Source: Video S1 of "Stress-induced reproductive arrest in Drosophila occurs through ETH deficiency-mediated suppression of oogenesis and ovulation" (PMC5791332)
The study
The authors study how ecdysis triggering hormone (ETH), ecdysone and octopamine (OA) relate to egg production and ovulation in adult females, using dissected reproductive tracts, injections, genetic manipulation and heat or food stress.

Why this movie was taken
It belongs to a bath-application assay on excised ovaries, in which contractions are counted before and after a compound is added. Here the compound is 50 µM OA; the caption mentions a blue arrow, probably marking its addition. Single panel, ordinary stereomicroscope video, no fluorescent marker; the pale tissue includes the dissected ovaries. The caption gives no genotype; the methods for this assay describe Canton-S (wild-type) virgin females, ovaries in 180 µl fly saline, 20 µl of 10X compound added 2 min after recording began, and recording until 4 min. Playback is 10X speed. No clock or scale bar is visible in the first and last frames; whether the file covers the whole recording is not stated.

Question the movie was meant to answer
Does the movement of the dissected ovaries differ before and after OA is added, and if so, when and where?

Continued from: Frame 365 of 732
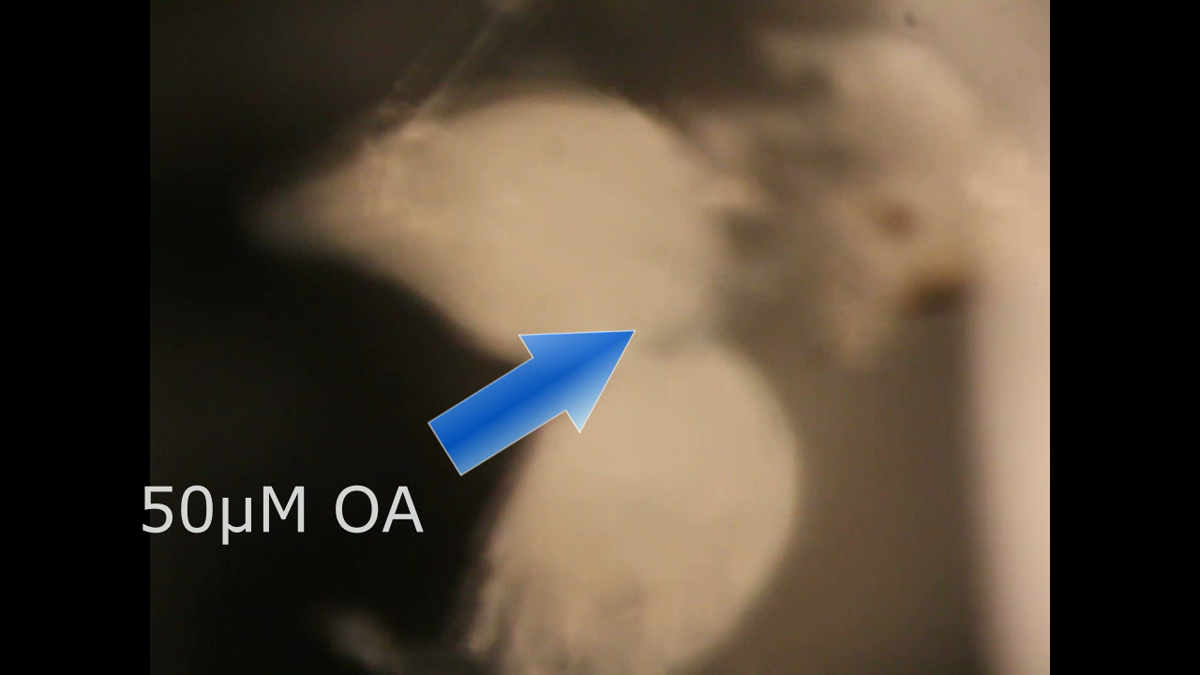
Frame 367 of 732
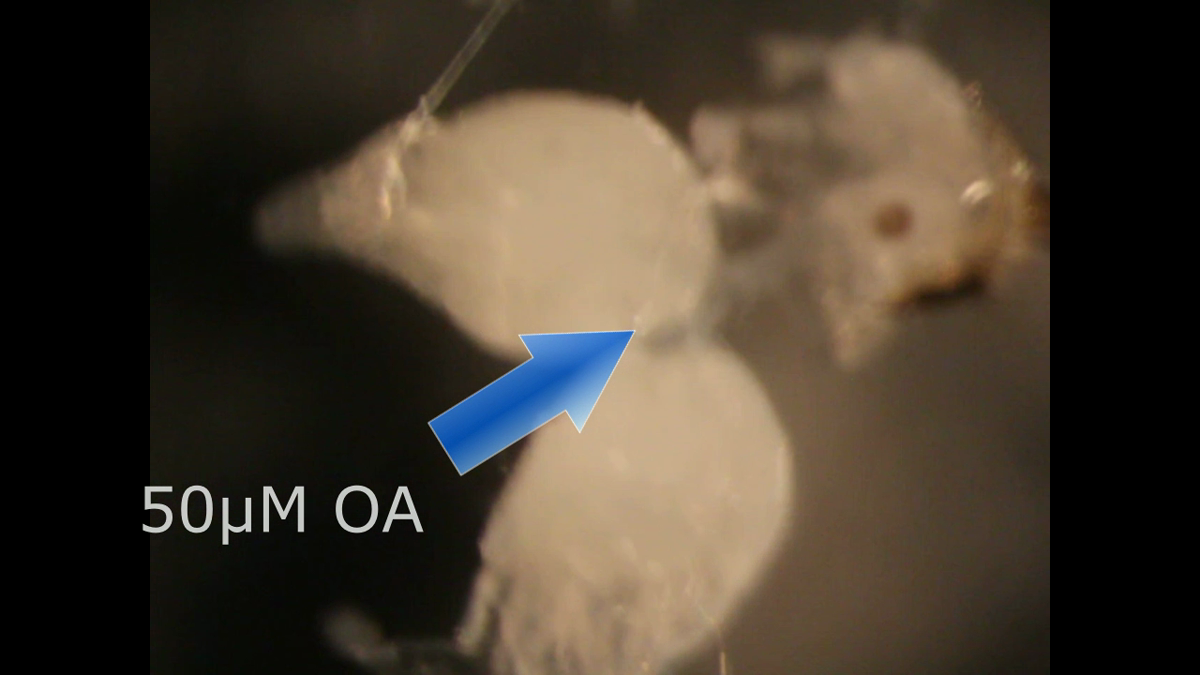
The ovaries come through the probable octopamine addition without a visible contraction. The pipette has withdrawn less than a second later, if the file spans the full 4 minutes, and the tissue is clearing but still soft. As the blur shrinks, the splayed ovary's margin draws in only slightly, supporting the earlier reading that its extra width was blur rather than sheath relaxation. This narrowing should not be counted as a squeeze either. The tapered ovary keeps its swollen base and narrow anterior end, and the spermatheca stays beside the terminal cuticle, so the fluid did not visibly displace the tract. No egg is evident in the oviduct.

The withdrawal strengthens the case that the drug has just been delivered, although its release is not itself visible. Octopamine is probably still mixing and diffusing through the sheaths toward its receptors. Fine outlines will only become a reference for squeezing and recovery once focus is fully restored.

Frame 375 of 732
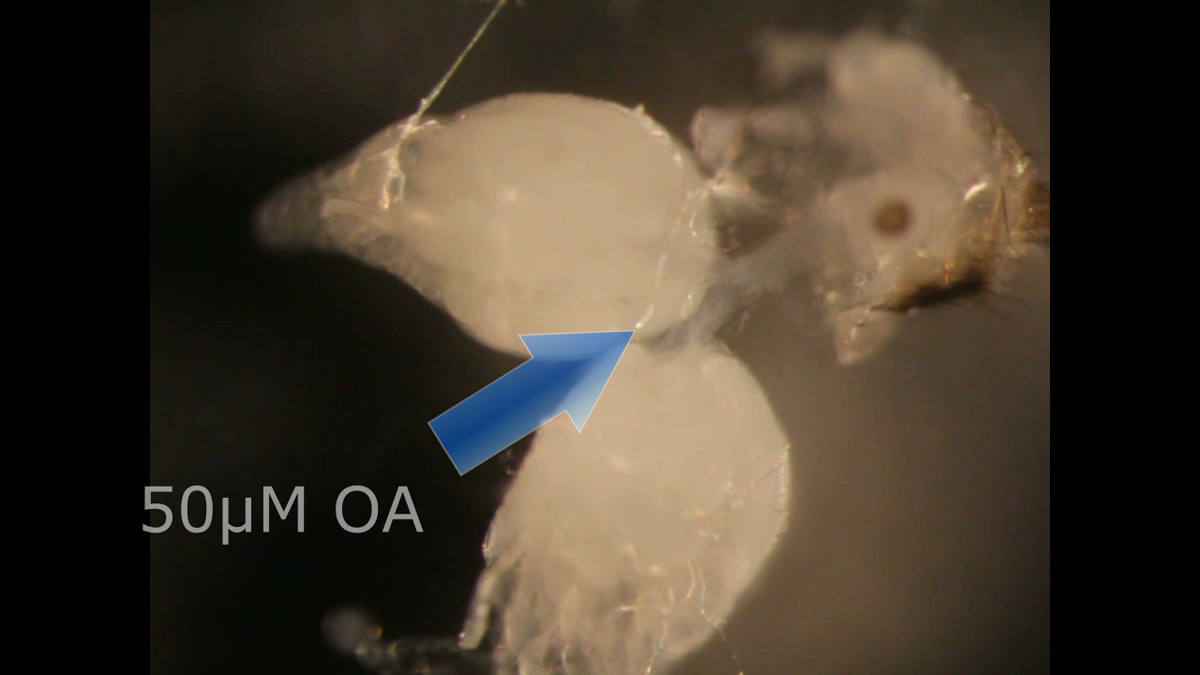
The ovaries are still at rest in the first few seconds after the probable octopamine addition. The tracheae, ovarioles and cuticle bristles finish sharpening here, so the slight narrowing of both ovaries is lost blur, not sheath shortening. Once sharp, both ovaries hold their basal curves, the tracheae keep their spacing and the spermatheca stays beside the terminal cuticle. The pale oviduct region between the ovarian bases and the outlet is readable again, with no egg evident in it.

This sharp, stable state is the better reference for judging a response. Compared with just before addition, ovaries and outlet have shifted together by only about 1% of the splayed ovary's visible length, so later repeated squeezing would be hard to blame on resettling. If the file spans the full 4 minutes, under 3 seconds have passed. Octopamine is probably still mixing and crossing the sheaths, or its receptors are signalling without yet raising muscle tension; the movie cannot tell which.

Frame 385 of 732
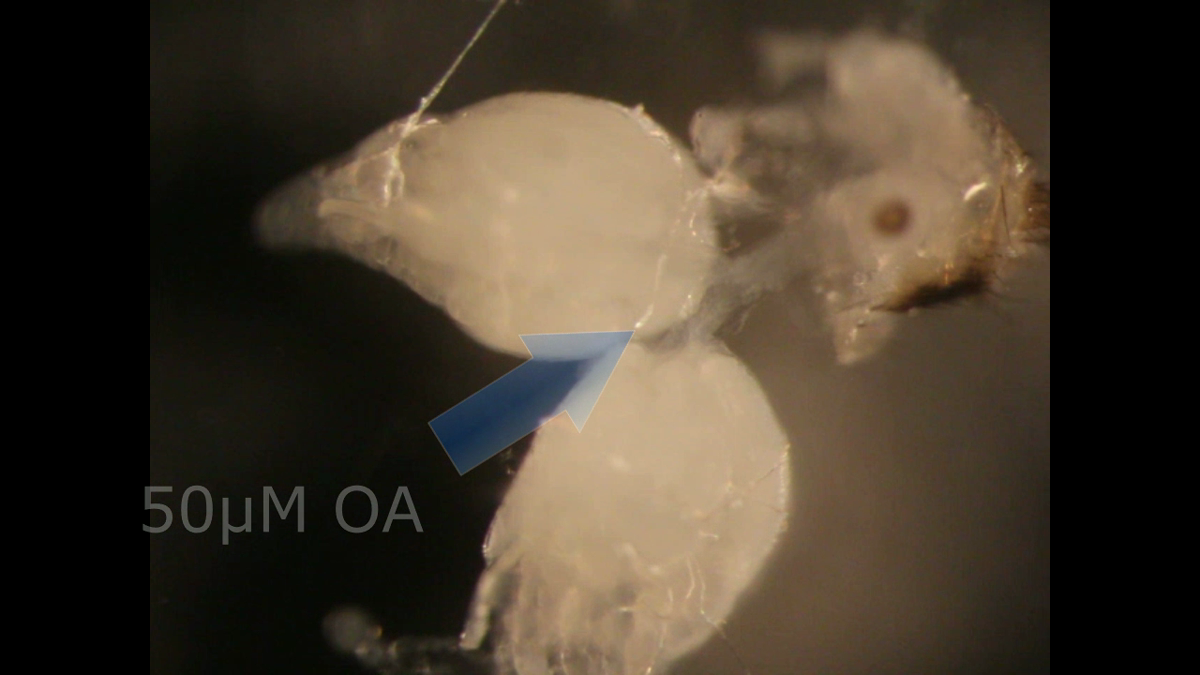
The tapered ovary begins to move locally at its anterior end, about 6 seconds after the probable octopamine addition if the file spans the full 4 minutes. There the boundaries between ovarioles become more distinct, and near the end of the interval one short stretch of the margin bulges outward and partly sinks back within about a second. A steadier change lies beneath it: the anterior part of the ovary becomes about 2% wider, while its swollen base barely moves.

The spermatheca and terminal cuticle keep both position and sharpness, so a whole-field focus change is unlikely. No such margin bump occurred during the baseline. Circular muscle squeezing one part of an ovariole could push an egg chamber against the loose sheath in this way; in other work, ovarioles inside isolated ovaries contract irregularly and independently (PMC1526757). One small bump is still weak evidence, and passive rolling after fluid addition could explain the slow widening. The splayed ovary keeps its basal curve, though its exposed ovarioles also look slightly better defined. No egg is evident in the oviduct.

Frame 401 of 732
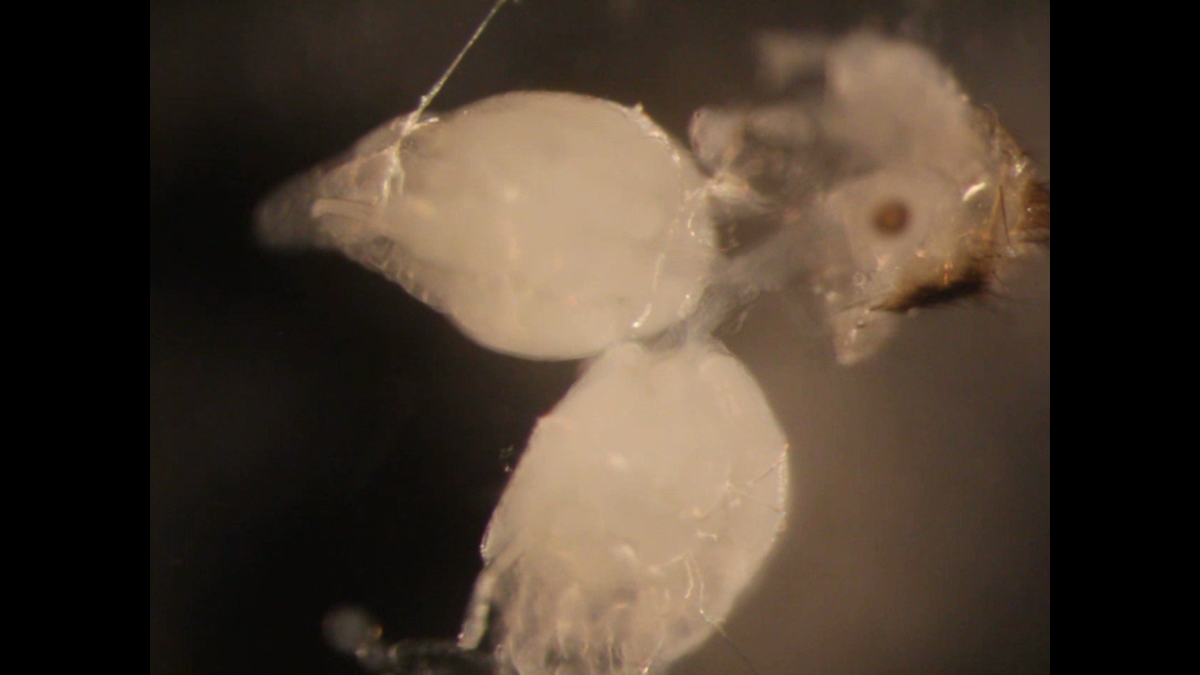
The ovaries now show small local contractions at their anterior ends, about 6 to 12 seconds after the probable addition if the file spans the full 4 minutes. In the tapered ovary, short stretches of the anterior margin bulge outward and sink back within a second or two, repeatedly, making it scalloped. Each bump is only about 2% of the ovary's greatest width, but nothing comparable occurred before addition. In the splayed ovary, the exposed ovarioles also rearrange and bunch slightly toward the base. Both swollen bases, the spermatheca and the terminal cuticle move little, so the whole tract is not shaking.

This strengthens the earlier hint. Brief, local, reversible bulging fits ovariole-sheath muscle squeezing egg chambers one ovariole at a time, rather than one wave over the whole ovary.

A slower change accompanies it: the tapered ovary's anterior part widens by almost another 5%, and its translucent ovariole slides further toward the tip. That could be sheath relaxation, ovarioles pushing outward, or rolling. No egg is evident in the oviduct. The slight tissue brightening coincides with the label fading, so it is not physiological.

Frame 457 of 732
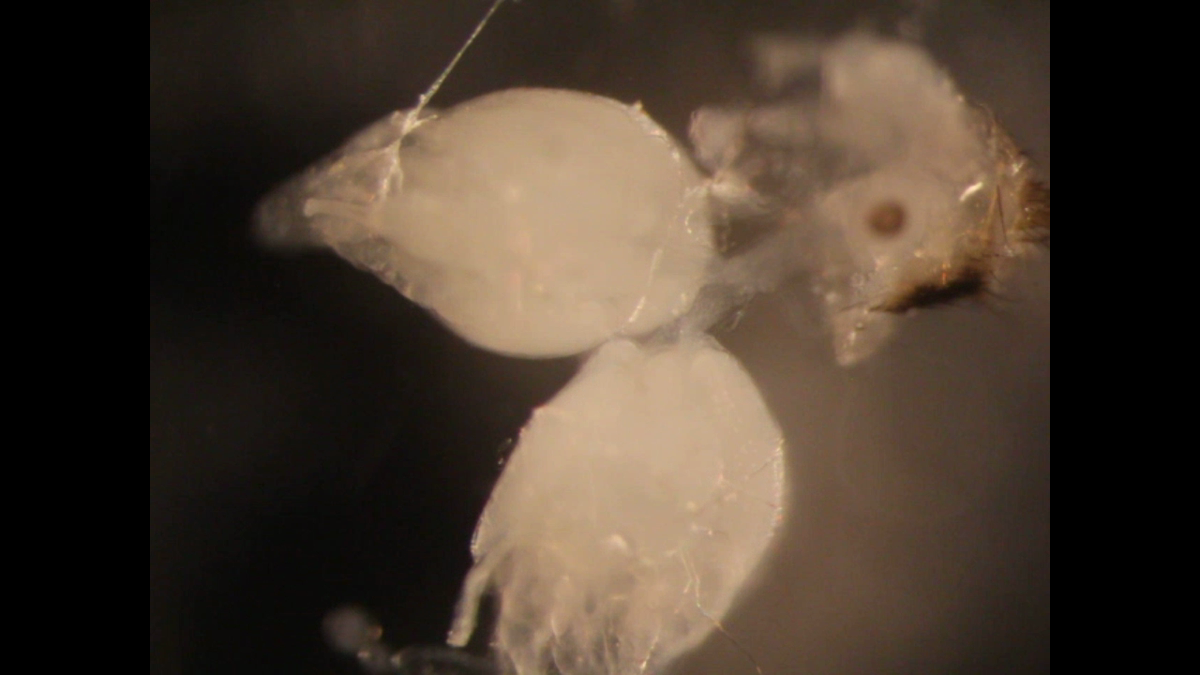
Both ovaries keep changing shape slowly while small local contractions continue at the tapered ovary's anterior end. There, short stretches of the margin still bulge and sink back within seconds, at irregular intervals, as independent ovarioles would do. The same region widens by a further 4% as its margins move apart, so the ovary is not simply drifting as a block.

The splayed ovary shows no rhythmic contraction yet. It eases toward the oviduct junction by about 2% of its visible length, over about 18 seconds if the file spans the full 4 minutes. Its outermost ovariole swings away from its neighbours and the gap between them opens, while the exposed ovarioles become more distinct. The nearby margin bulges outward more than the opposite margin moves inward.

These slow movements do not reverse. Rising muscle tone could draw the ovary toward its base and push ovarioles apart at the open end, but sheath relaxation or slow rolling could also fan them. The spermatheca and the tapered ovary's base shift slightly too, so some passive movement is likely. No egg is evident in the oviduct.

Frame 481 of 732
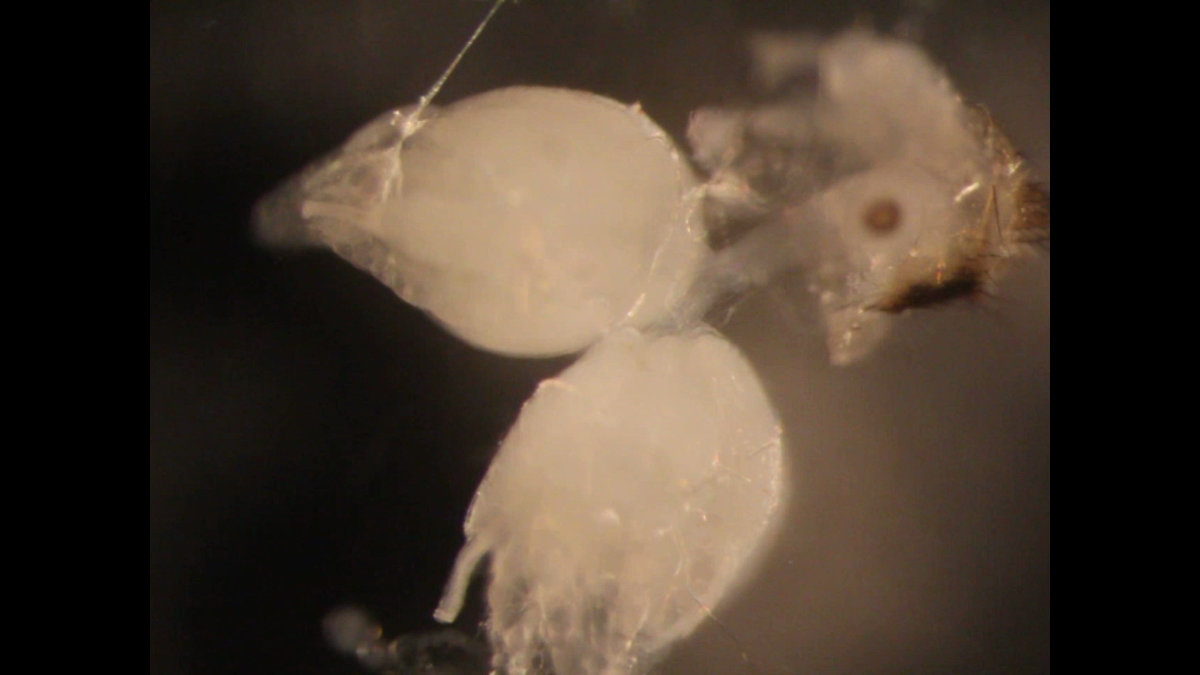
The splayed ovary begins to contract strongly, about 37 seconds after the pipette's entry if the file spans the full 4 minutes. After about 6 seconds of only slow creep, its body is pulled toward the oviduct junction by about 5% of its visible length, is largely released within about 0.7 second, and is pulled again about 1.3 seconds after the first pull. The interval ends with this second pull in force. So these are quick twitches with recovery between them, not one sustained shortening.

The body and exposed ovarioles move as a unit while the base moves roughly two-thirds as far, so most shortening lies near the base and the adjoining oviduct. In other work, peritoneal-sheath contractions are largest at the base of the ovary and oviduct contractions last 1–2 seconds (PMC1526757), so either or both could act here. The outermost ovariole swings furthest, probably because it is free.

The base of the tapered ovary is nudged, and the spermatheca and terminal cuticle are tugged slightly toward the ovaries. The speed and repetition argue strongly for muscle over settling, and no new pipette entry explains them. No egg is evident in the oviduct.

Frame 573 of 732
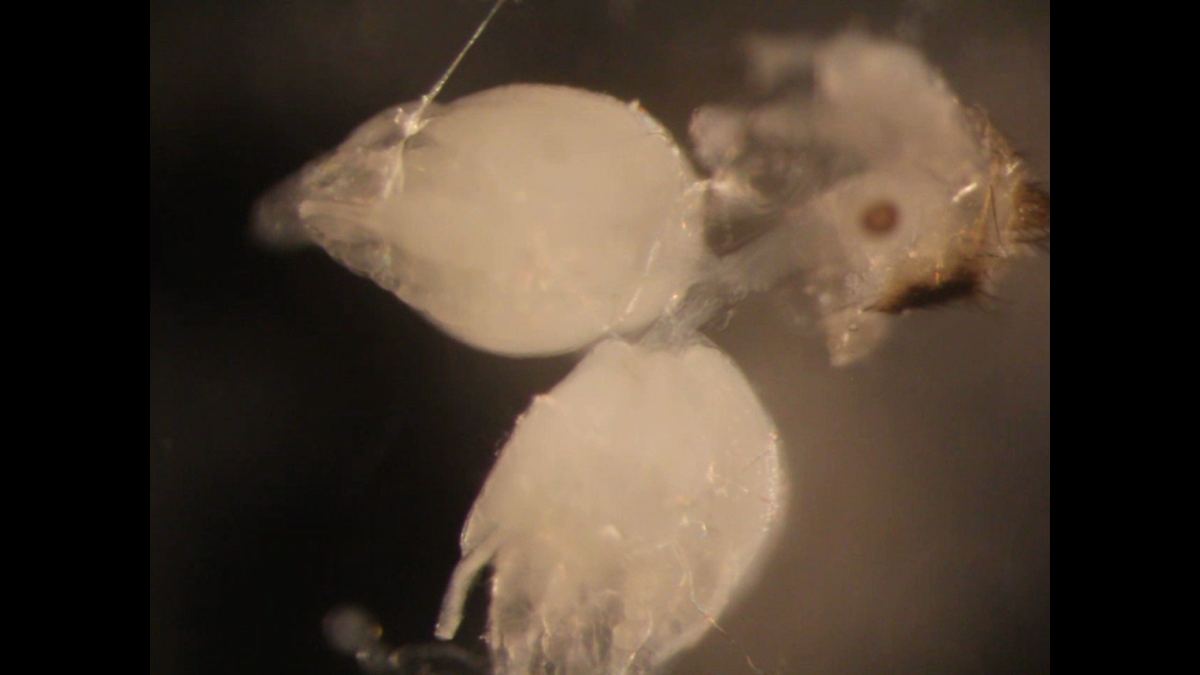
The splayed ovary now fires a bout of repeated quick contractions and then falls silent. For about 8 seconds after the previous pull, if the file spans the full 4 minutes, it twitches roughly every 1.3 seconds, each time drawn toward the oviduct junction and largely released in under a second. The twitches vary in strength, then space out: large ones recur after gaps of about 3 to 7 seconds, with small ones between. At least 8 large and 5 weaker pulls follow, the last large one about 61 seconds after the probable octopamine addition. The last 7 seconds are still.

Release is almost as fast as the pull, so this is active twitching with elastic recoil. The ovary also does not return fully: between twitches it rests a little closer to the junction than before the bout, suggesting some held tone or slack taken up. Similar bouts are an intrinsic, myogenic pattern in untreated tracts (PMC1526757), so octopamine may be triggering or strengthening the muscle's own bursts.

The tapered ovary moves by only a pixel-scale nudge with each pull. Its own anterior margin keeps bulging locally and irregularly. No egg is evident in the oviduct.

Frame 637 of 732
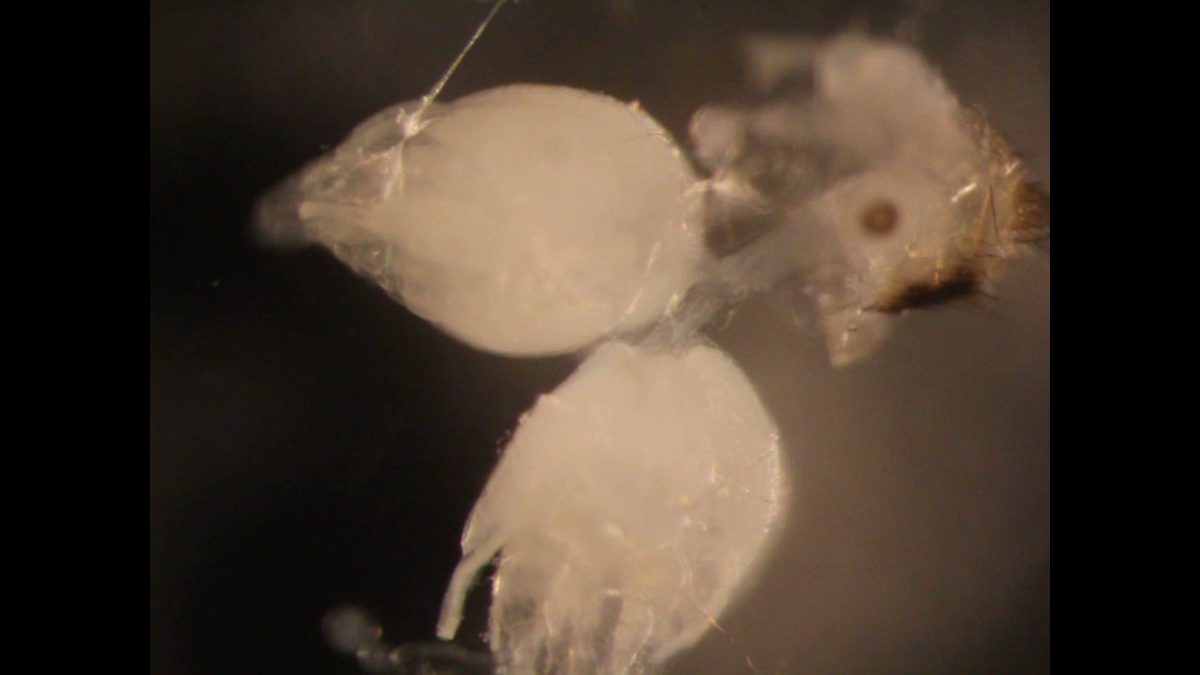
The splayed ovary rests after its bout of twitches for most of this interval, about 20 seconds if the file spans the full 4 minutes. Only one weak twitch, about a fifth of the earlier strength, interrupts the quiet near its start. Just before the end the ovary gives another partial pull toward the oviduct junction, nearly released by the last moment, so activity may be returning. Quiet gaps between bouts are normal for this muscle in isolated tracts (PMC1526757).

Between these events there is slow creep. The splayed ovary eases away from the tapered ovary, exposing a little more of the translucent oviduct junction, and the gaps between its exposed ovarioles become clearer. It gives back part of the ground gained during the bout, as expected if residual tone falls or the tissue recoils, though octopamine's relaxing action on the oviduct in other work would look similar.

The tapered ovary keeps its base, and its anterior margin still bulges briefly now and then, so its ovarioles stay active while the larger contractions pause. The spermatheca stays in place. No egg is evident in the oviduct.

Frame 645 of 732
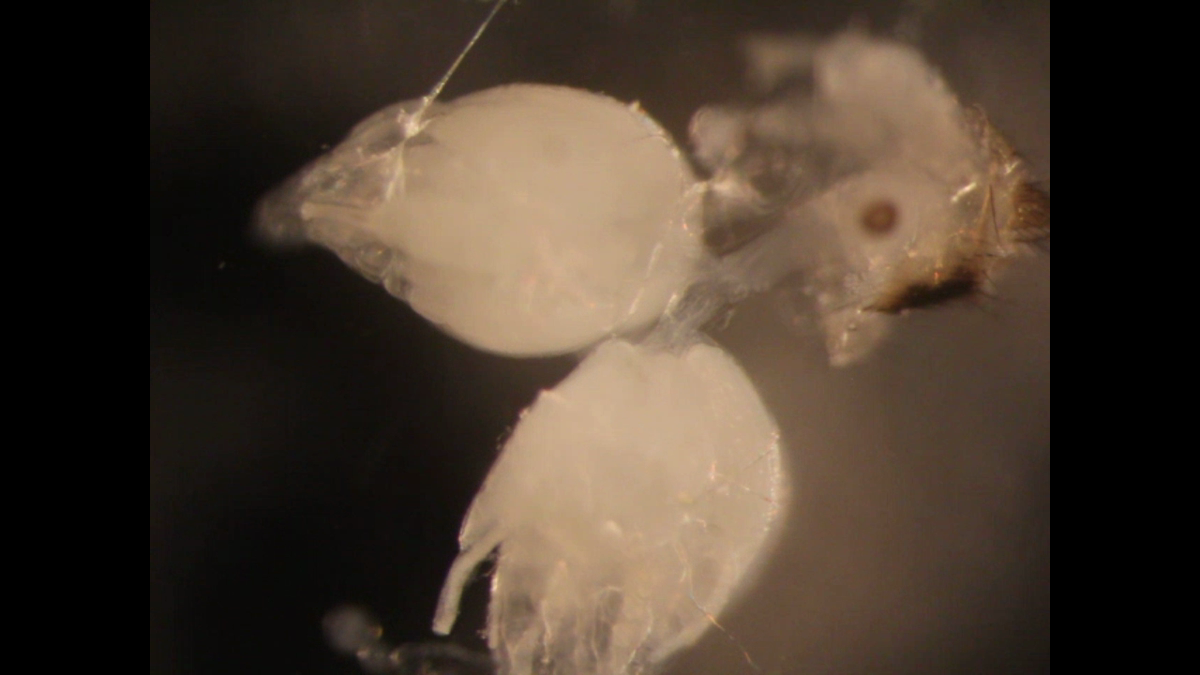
The splayed ovary contracts strongly twice more, about 90 seconds after the probable octopamine addition if the file spans the full 4 minutes. Two pulls come about 1.3 seconds apart, each as large as those of the first bout: the body is drawn toward the oviduct junction by about 5% of its visible length, the base follows about two-thirds as far, and the ovary springs back within about 0.7 second. By the end of the interval it is largely relaxed, with a small residual shift toward the base that the two pulls leave behind.

The same spacing, direction and pattern of movement as before suggest the same muscle firing a second, shorter bout, most likely the peritoneal sheath near the base with the adjoining oviduct. Rolling or settling could not go back and forth this fast.

The tapered ovary is again only nudged, by about 1% of its length or less, and the spermatheca is tugged slightly toward the ovaries, so the contraction stays mainly in one ovary. The tapered ovary's anterior margin becomes more scalloped as its own ovarioles bulge. No egg is evident in the oviduct.

